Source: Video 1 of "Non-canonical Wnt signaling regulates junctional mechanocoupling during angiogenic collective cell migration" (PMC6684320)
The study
The authors scratch confluent monolayers of human umbilical vein endothelial cells (HUVECs) with a pipette tip, let the cells migrate into the gap, and test what Wnt5a signalling does in their collective polarity and migration. Leader cells are the first row at the wound edge; followers are the rows behind.

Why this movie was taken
It shows the raw signal of a sensor for active Cdc42, a small GTPase, in control cells (control siRNA). Cells carry the lentiviral FRET sensor Cdc42-2G; only its ECFP fluorescence is shown, not the FRET ratio, so grey level alone does not report Cdc42 activity. Contrast appears inverted (darker = more signal). Transduced and untransduced cells are mixed, so pale areas are not necessarily cell-free. Single widefield panel, 63x oil objective, at the leading edge; bleaching corrected. Images were taken every 1 s for 5 min; the file has fewer frames than that and no clock, so time per frame is uncertain. Scale bar 20 µm.

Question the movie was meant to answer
Where is the sensor signal in cells at and near the wound edge, and how does it change over time?

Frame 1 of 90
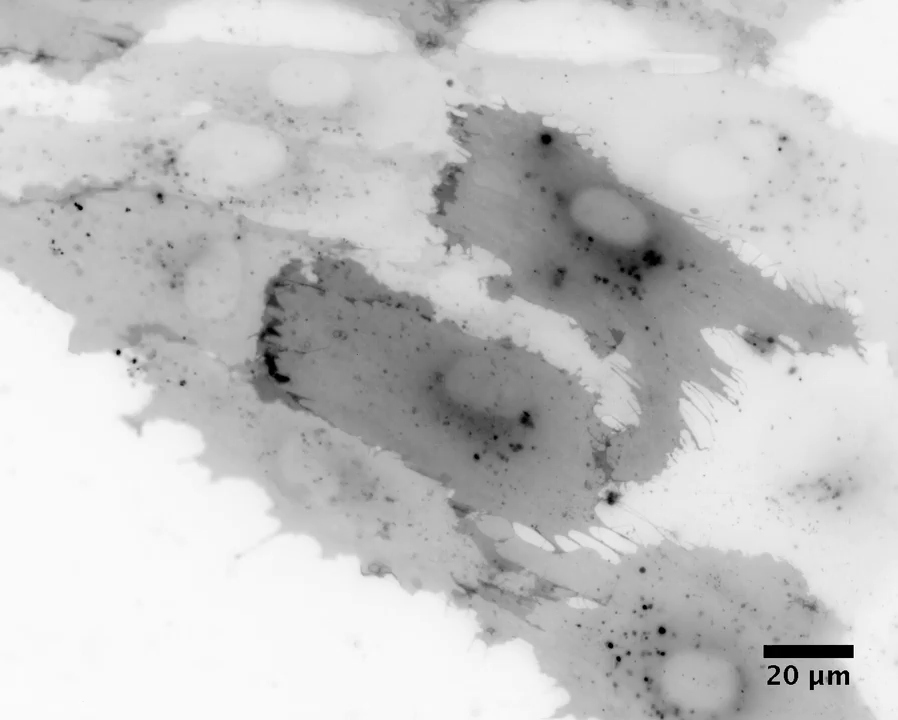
Endothelial cells at a scratch edge migrate as a connected sheet: leaders push actin-driven lamellipodia into the gap while followers stay coupled through cadherin junctions, which in other studies transmit force and directional cues between cells. Cdc42 cycles between GDP- and GTP-bound states, acting through effectors to steer actin and polarity. The experiment asks where these control cells carry its sensor, the baseline for testing Wnt5a; ECFP alone shows sensor abundance and location, not activation.

At this moment the cells are spread and elongated, many lying roughly parallel. The scalloped margin facing the large pale area is probably the leaders' front, although untransduced cells could lie beyond it. Just behind it, a strongly expressing cell, probably a follower, concentrates sensor in wedges at the end abutting a dimmer neighbour. These may be junctional membrane folds or overlaps; thicker, layered membrane would also raise the widefield signal. Sensor also fills the cytoplasm, is weaker over nuclei, and gathers in perinuclear puncta, probably endosomes or Golgi-derived membranes. Fine membrane fingers fringe several borders, consistent with junctional fingers or retraction fibres under tension. Expression differs greatly between cells, so brightness cannot rank their Cdc42 activity. One frame cannot show which borders are advancing.

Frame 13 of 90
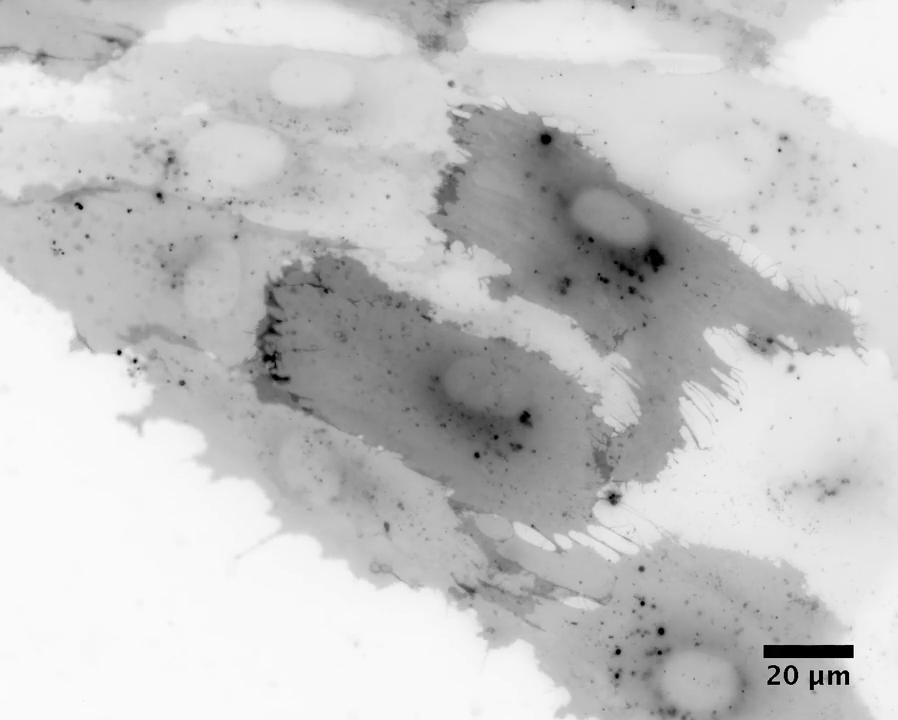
A front-row cell opens a small protrusion into the gap while the follower remodels its contact with the dimmer neighbour. In the front cell lying along the follower's flank, a sensor-rich ruffle at the margin gives way to a thin, sensor-poor sheet that spreads up to about 2-3 µm outward. This looks like a ruffle unfolding into a lamellipodium, probably driven by actin, which is unlabelled. Just behind it sit two ring-shaped vesicles, already faintly visible under the ruffle at the start. Sensor-bearing membrane around an unlabelled lumen would give this look, as in macropinosomes, but closure is not seen. The rest of the front hardly moves.

At the follower's end, the solid wedges break into smaller pieces and a finer lattice, and their dense signal falls by about a sixth although the contact stays in place. Folds or fingers may be reshaped by actin and tension; thinning of layered membrane would look the same.

In the other strongly expressing cell, darker patches along the flank facing this follower fade or shrink, while the longer membrane fingers persist. Perinuclear puncta shift locally but stay clustered. ECFP cannot say whether Cdc42 activity changes at any of these sites.

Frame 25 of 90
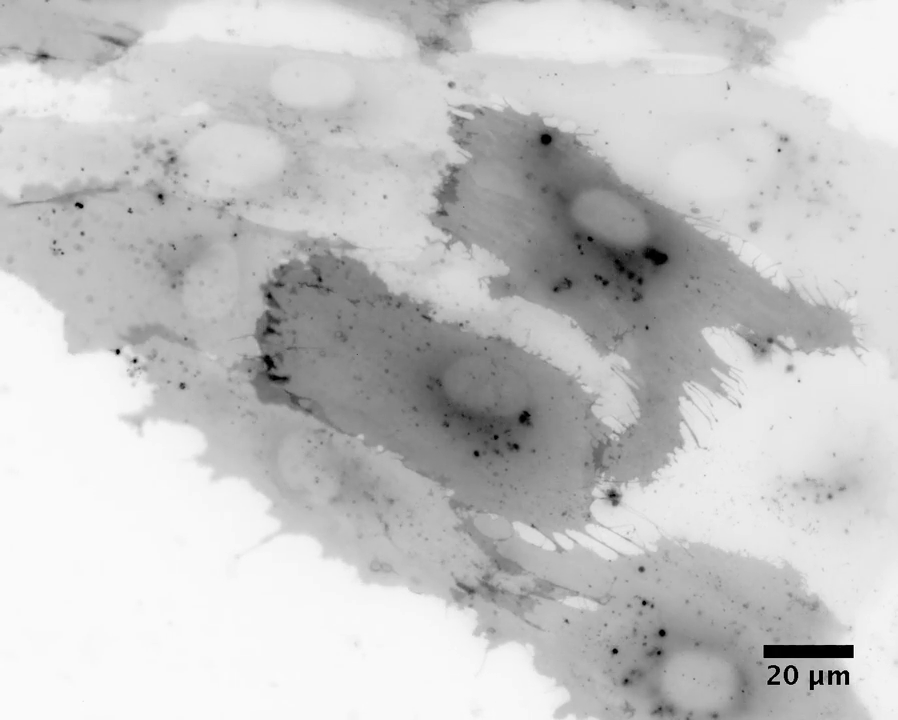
A second stretch of the front now pushes out while the first protrusion keeps most of its gain. Close to where the flanking front cell meets the next front-row cell, a small notch ending in a spike fills in and the edge moves outward by up to about 2 µm. A broad actin-driven lamellipodium probably did this, though actin is unlabelled. Elsewhere the front keeps its scallops, so leaders extend in patches rather than in step.

At the follower's contact end, the lattice condenses into short pieces and the wedges become narrower and more clearly separate, all pointing inward. Their dense signal keeps falling slowly, so the folds are being reorganised more than rebuilt, perhaps as junctional fingers are pulled or flattened. On the flank away from the gap, a small cleft in the follower's border closes and leaves a short sensor-rich seam, as expected when two membrane lobes meet or overlap.

The follower's opposite end begins to draw back by about 1 µm from its sensor-poor neighbour. Its overlap with the other strongly expressing cell thins, and small pale openings appear beside it. Bridges still span the gaps, so adhesion holds at points. None of this shows whether Cdc42 activity changed.

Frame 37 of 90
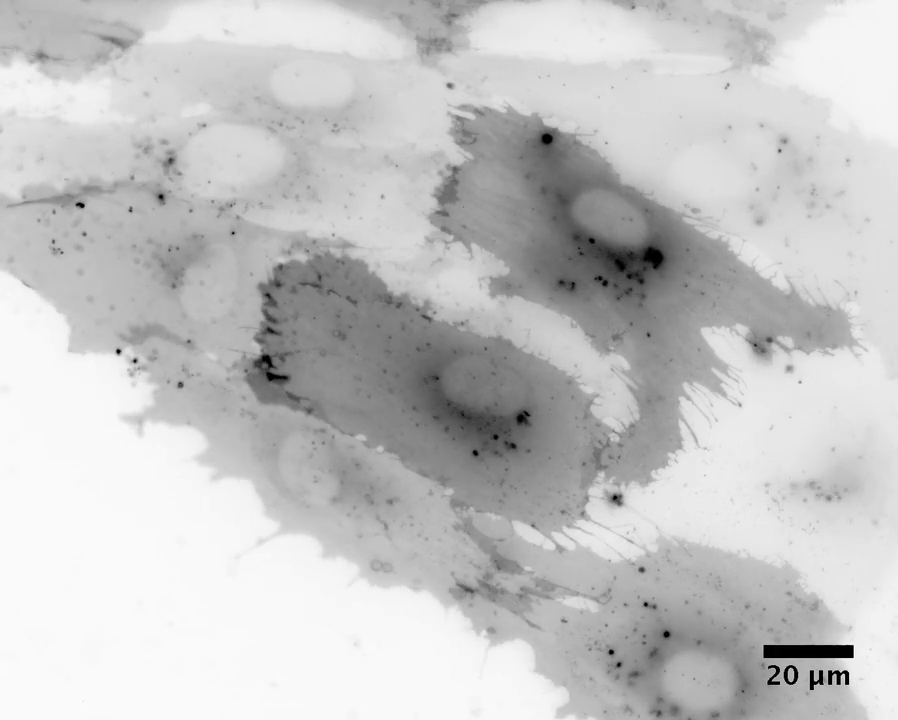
The follower is peeling back at the end away from the dim neighbour while it holds on at its contact end. Its trailing border withdraws by roughly another 1 µm, the sensor-rich overlap with the other strongly expressing cell loses about half its dense signal, and pale spots open beside it. The thin bridges lengthen and mostly persist, as expected for anchored retraction fibres. Actomyosin contraction probably draws this end in, though spreading of overlapping membrane could also thin the patch.

At the contact with the dim neighbour, most wedges thin into a more regular comb of inward-pointing teeth, while the middle lattice briefly gathers into a denser clump. A small pale spot appears beside the clump, spanned by fine fibres. There the two cells overlap less or part slightly, while neighbouring stretches stay joined.

At the front, the newer protrusion next to the adjoining front-row cell continues to fill in. The earlier one begins to withdraw at one side, leaving a thin fibre that points into the gap. The paired rings remain behind it. Protrusion and withdrawal therefore run side by side along one leader margin. Whether Cdc42 activity differs at these sites remains unknown.

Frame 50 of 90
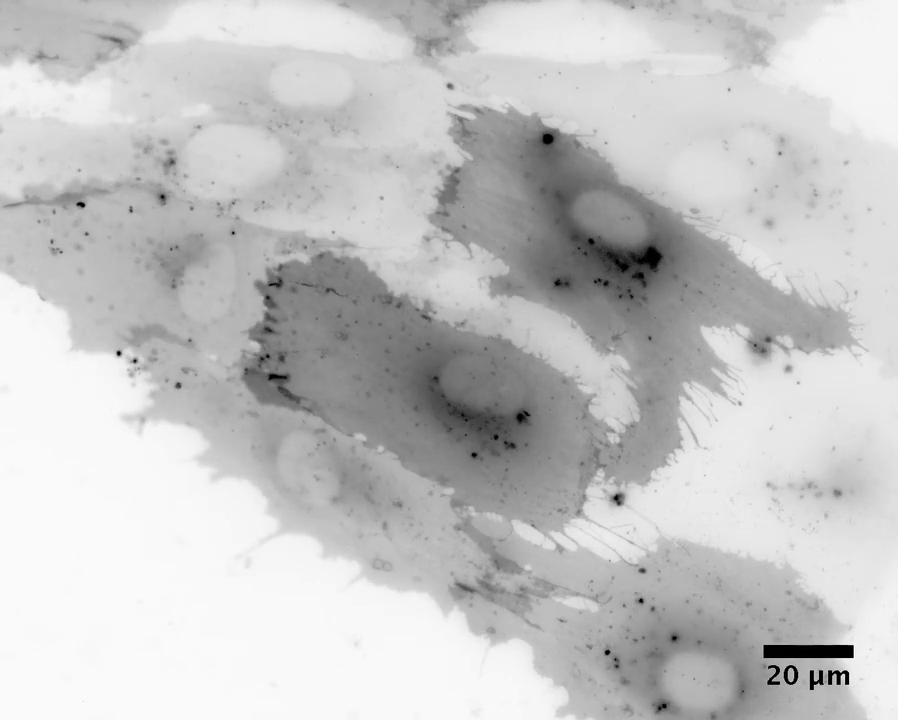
The follower is thinning the folds at its contact with the dim neighbour while staying attached there. The comb's teeth become shorter, the dense clump between them breaks into dots, and only one short bar stays dense. Junctional fingers may be relaxing or their layered membrane spreading flat; local loss of actomyosin pull is one possible cause. Beside the bar, the follower's corner toward the front spreads about 1 µm over or under its neighbour. A narrow fold along that flank widens near the contact into a sensor-rich strip, so thinning at the teeth goes with spreading next to them.

The opposite end continues to withdraw, more slowly than before, and its bridges lengthen without an obvious break.

Small puncta become more distinct in an arc beside the follower's nucleus, probably as vesicles regroup there, though a slight focus shift could contribute. The paired rings in the front cell persist and drift only slightly away from the margin, so if they are macropinosomes they are not being processed quickly.

The front extends a little more near the adjoining front-row cell and then stalls, leaving the rest of the margin almost unchanged. ECFP still cannot show whether Cdc42 activity changes with any of this.

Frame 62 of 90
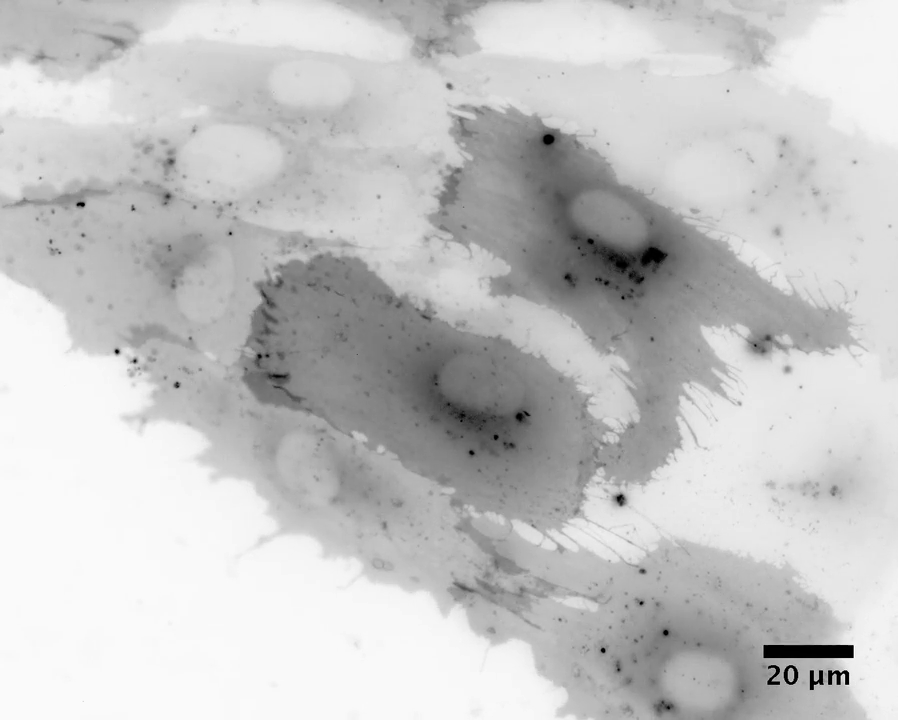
The follower is now pushing membrane across its contact with the dim neighbour. Between the slanted teeth and the neighbour, a thin smooth lobe spreads outward by about 1.5 µm on average, filling in the jagged border and narrowing the small pale spot there. It is probably a junctional lamellipodium: in other endothelial cells, actin-driven lamellipodia arise at junctions and help form new VE-cadherin adhesions (PMC5738342, PMC6119192). Here neither actin nor VE-cadherin is labelled, and withdrawal of the neighbour's edge could add to the change.

Behind the lobe, the short teeth lengthen into slanted, inward-pointing wedges and regain a little dense signal, while the rest of the contact continues to thin. Protrusion at the edge and folding just behind it therefore occur together.

The thin fold along the follower's flank away from the gap breaks into faint fragments, and part of the strip on its front-facing side becomes paler. Neighbouring stretches of border remodel out of step.

The opposite end still retreats slowly and its bridges persist. At the front, the protrusion beside the paired rings gives up part of its gain, so leader extension is not sustained there. Cdc42 activity cannot be read from this signal.

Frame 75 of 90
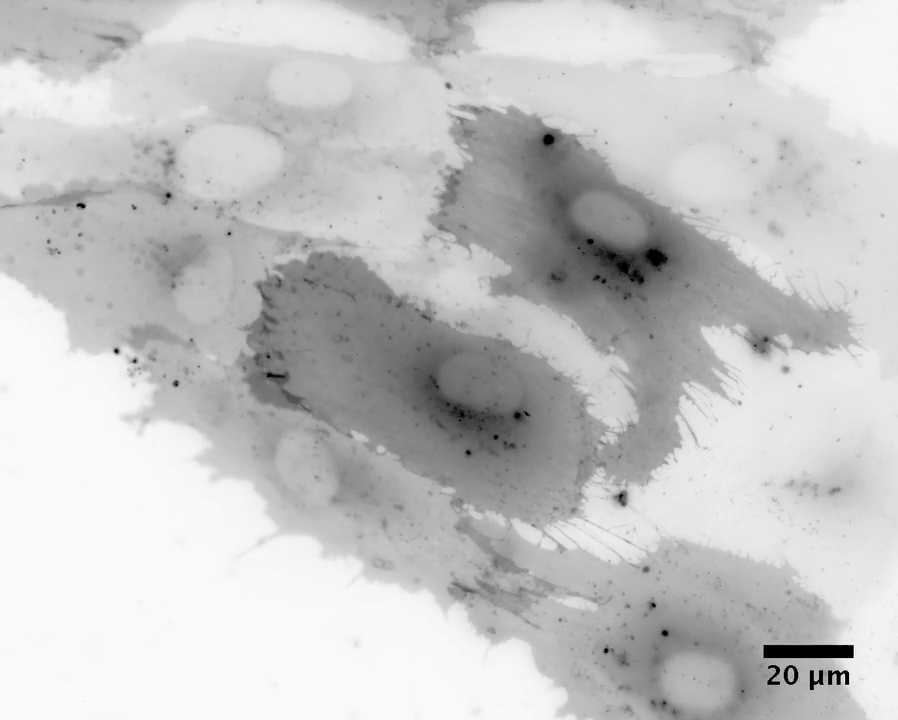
The follower holds its lobe over or under the dim neighbour while the folds behind it thin again. The lobe gathers into one rounded bulge, reaches about 2 µm beyond the earlier border, and covers most of the small pale spot. Fine spikes project from its edge. The slanted wedges thin into slender teeth and the largest remains a short, dense bar. Membrane may be spreading out of the folds into the lobe, or the junctional fingers may be relaxing; the sensor cannot separate these.

The nuclei suggest what this does for the pair. The follower's nucleus has by now shifted 1-2 µm toward this contact, and the dim leader's nucleus about 1-2 µm the same way, while the other strongly expressing cell's nucleus has hardly moved. With the follower's opposite end still easing back, the follower is probably following its neighbour rather than only reworking a fixed junction.

On the flank away from the gap, the fragmented fold partly re-forms as a beaded line. Fine puncta become denser beside the follower's nucleus, and one cluster in the other strongly expressing cell fades; vesicle transport or a focus change could explain both. The paired rings persist, and the front makes no clear net advance.

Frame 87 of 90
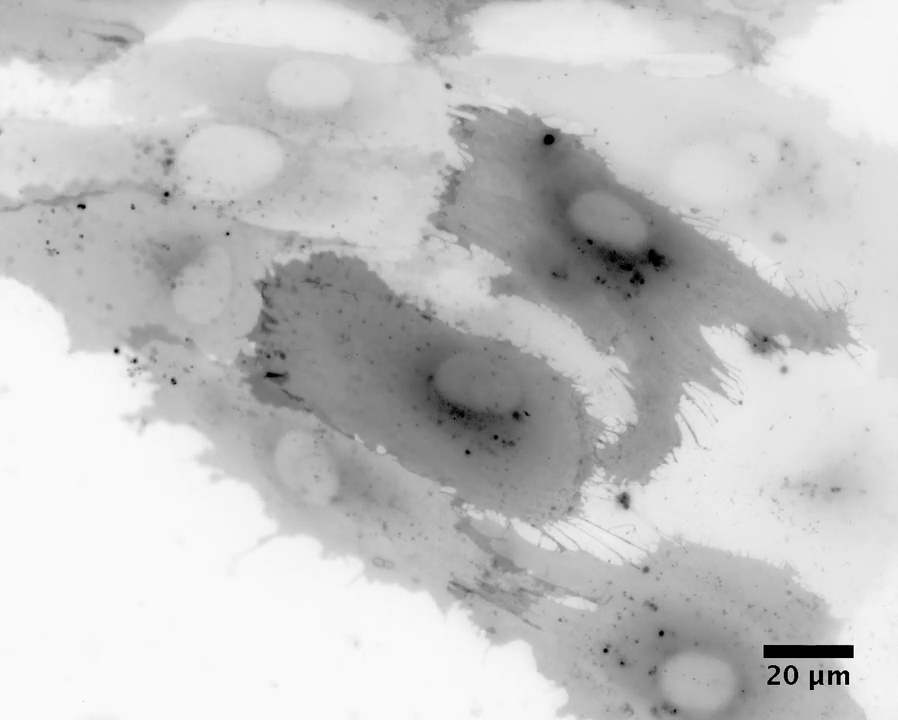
The follower draws back part of the lobe it had spread across the dim neighbour. The bulge's edge withdraws by about half its earlier advance, and the small pale spot beside it is exposed again. This extension and partial withdrawal fits an intermittent junctional lamellipodium; in zebrafish vessels such protrusions oscillate over about 6 min (PMC6119192). The remaining edge still lies slightly ahead of where it began, so a small gain may be kept.

Behind the lobe the slender teeth change little in total signal, and some separate into dots just above the dense bar. The bar thickens at its outer end into a compact wedge, so one junctional fold gathers membrane while others stay thin. Uneven actomyosin pull could do this, although passive refolding would look similar. The beaded fold on the flank away from the gap fragments again.

In the other strongly expressing cell, the dense clump beside the nucleus loosens into smaller puncta, consistent with vesicles dispersing within an endosomal or Golgi-associated cluster. The paired rings in the front cell persist.

The follower's opposite end has nearly stopped retreating, its bridges persist, and the front shows no clear net advance. Whether Cdc42 activity follows the lobe needs the FRET ratio.

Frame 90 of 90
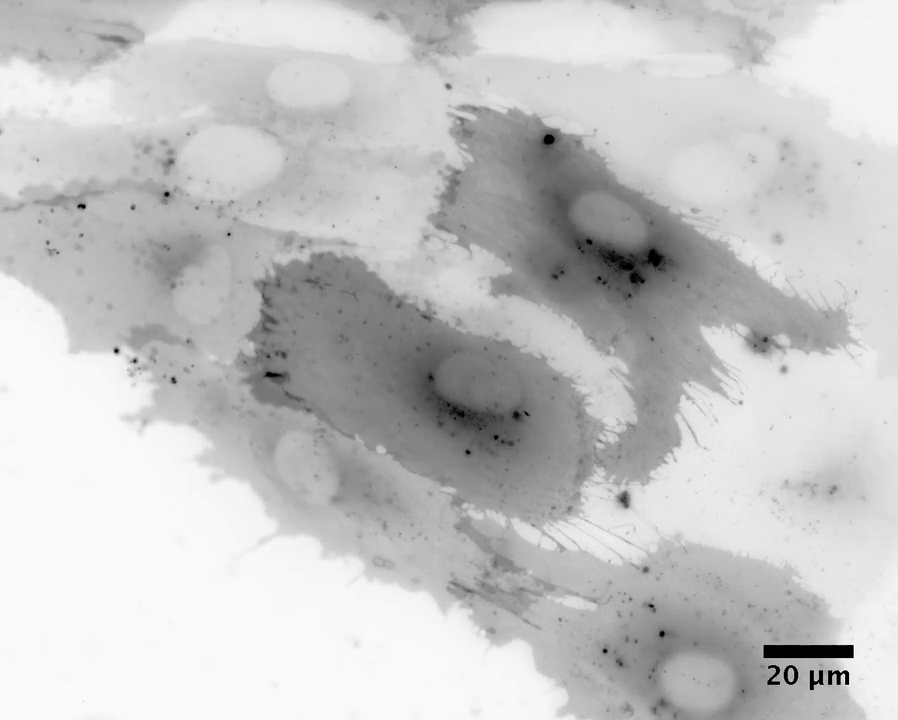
The cells change very little over these last few frames, which fits junctional remodelling that takes longer than this brief interval. The follower keeps its short teeth and the compact wedge at the contact with the dim neighbour. The fine fingers of the other strongly expressing cell stay anchored, as expected for retraction fibres or junctional links under tension. Puncta shift only slightly, and the paired rings persist.

Across the movie, the follower has spread a lobe across its leader-side contact and partly withdrawn it, pulled its opposite end back by about 4 µm, and shifted its nucleus toward the leader. The front has made only small patch-like extensions that were partly withdrawn. That does not mean migration has stalled: endothelial sheets in other scratch assays typically advance tens of micrometres per hour, so about five minutes would give only a few micrometres at most.

The sensor is spread through the cytoplasm, denser at junctional folds and perinuclear vesicles, partly because membrane is thicker or layered there. The folds at the leader-side contact have lost about half their dense signal. Where Cdc42 is active, and whether its activity differs between leaders and followers, needs the FRET ratio.

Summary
The endothelial cells migrate as a coupled sheet, and here a follower remodels and shifts more visibly than the sheet advances. Cdc42 would guide actin and polarity in this process, but ECFP shows only where its sensor is. Timing is uncertain; the full recording lasted 5 min.

At frame 1 the follower carries dense sensor-rich wedges at its contact with a dim leader. These fragment by frame 13, become a comb of teeth by frame 37 and shrink by frame 50. A partial lengthening at frame 62 is temporary, and the dense signal there falls by about half overall. At the same contact a thin lobe spreads about 2 µm across the leader by frames 62-75 and is half withdrawn by frame 87, probably a junctional lamellipodium. Meanwhile the follower's opposite end retreats about 4 µm, fastest around frames 13-50, leaving bridges that lengthen but mostly hold.

The front extends in patches: one stretch by up to 2-3 µm by frame 13, its neighbour by about 2 µm between frames 19 and 44. The first then loses nearly all its gain and the second about half.

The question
The movie answers this partly. It shows sensor location well: throughout the cytoplasm, weaker over nuclei, and concentrated in perinuclear puncta, junctional folds and thin membrane fingers (frame 1 onward). The clearest change is at the follower's contact with the leader, where dense wedges become thin teeth beside a compact wedge and a lobe comes and goes (frames 1, 37, 50, 62, 75, 90). The front shows no lasting sensor-rich band. Layered or thicker membrane could account for much of the junctional signal. The authors' own close-up calls this contact a leader-follower interface; other identities are inferred. This movie does not show where Cdc42 is active. In the authors' ratio movie of the same field, the early displayed FRET ratio in this follower is highest at this contact end, but that movie is not corrected for bleaching and the ratio fades throughout, so changes over time cannot be trusted.

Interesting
1. The follower's teeth point inward at its end facing the leader. In other endothelial work, tubular VE-cadherin junctions extend from leaders into followers (PMC13404086), and these teeth may be follower membrane around such fingers. I am moderately unsure. Labelling VE-cadherin and the two cells' membranes differently, then inhibiting myosin, would test this.

2. Paired rings already lie under a sensor-rich ruffle at the front in frame 1. They become clear as the ruffle flattens by frame 13, and drift about 2 µm inward by frame 90. This front cell may have taken up fluid by macropinocytosis before or as the movie began. Confidence is low to moderate because closure was not seen; fluorescent dextran uptake, with and without EIPA, would test it.

3. The follower's nucleus moves about 1.5-2 µm toward its leader, and the leader's nucleus about 1-2 µm in a similar direction, while the other strongly expressing cell's nucleus moves no more than about 0.5 µm, which argues against stage drift. With the lobe at one end and retreat at the other, the follower is probably moving after its leader, more along the front than straight into the gap. I am fairly sure of the shifts, not their cause. Longer tracking with a nuclear marker, while blocking myosin or VE-cadherin, would test this.

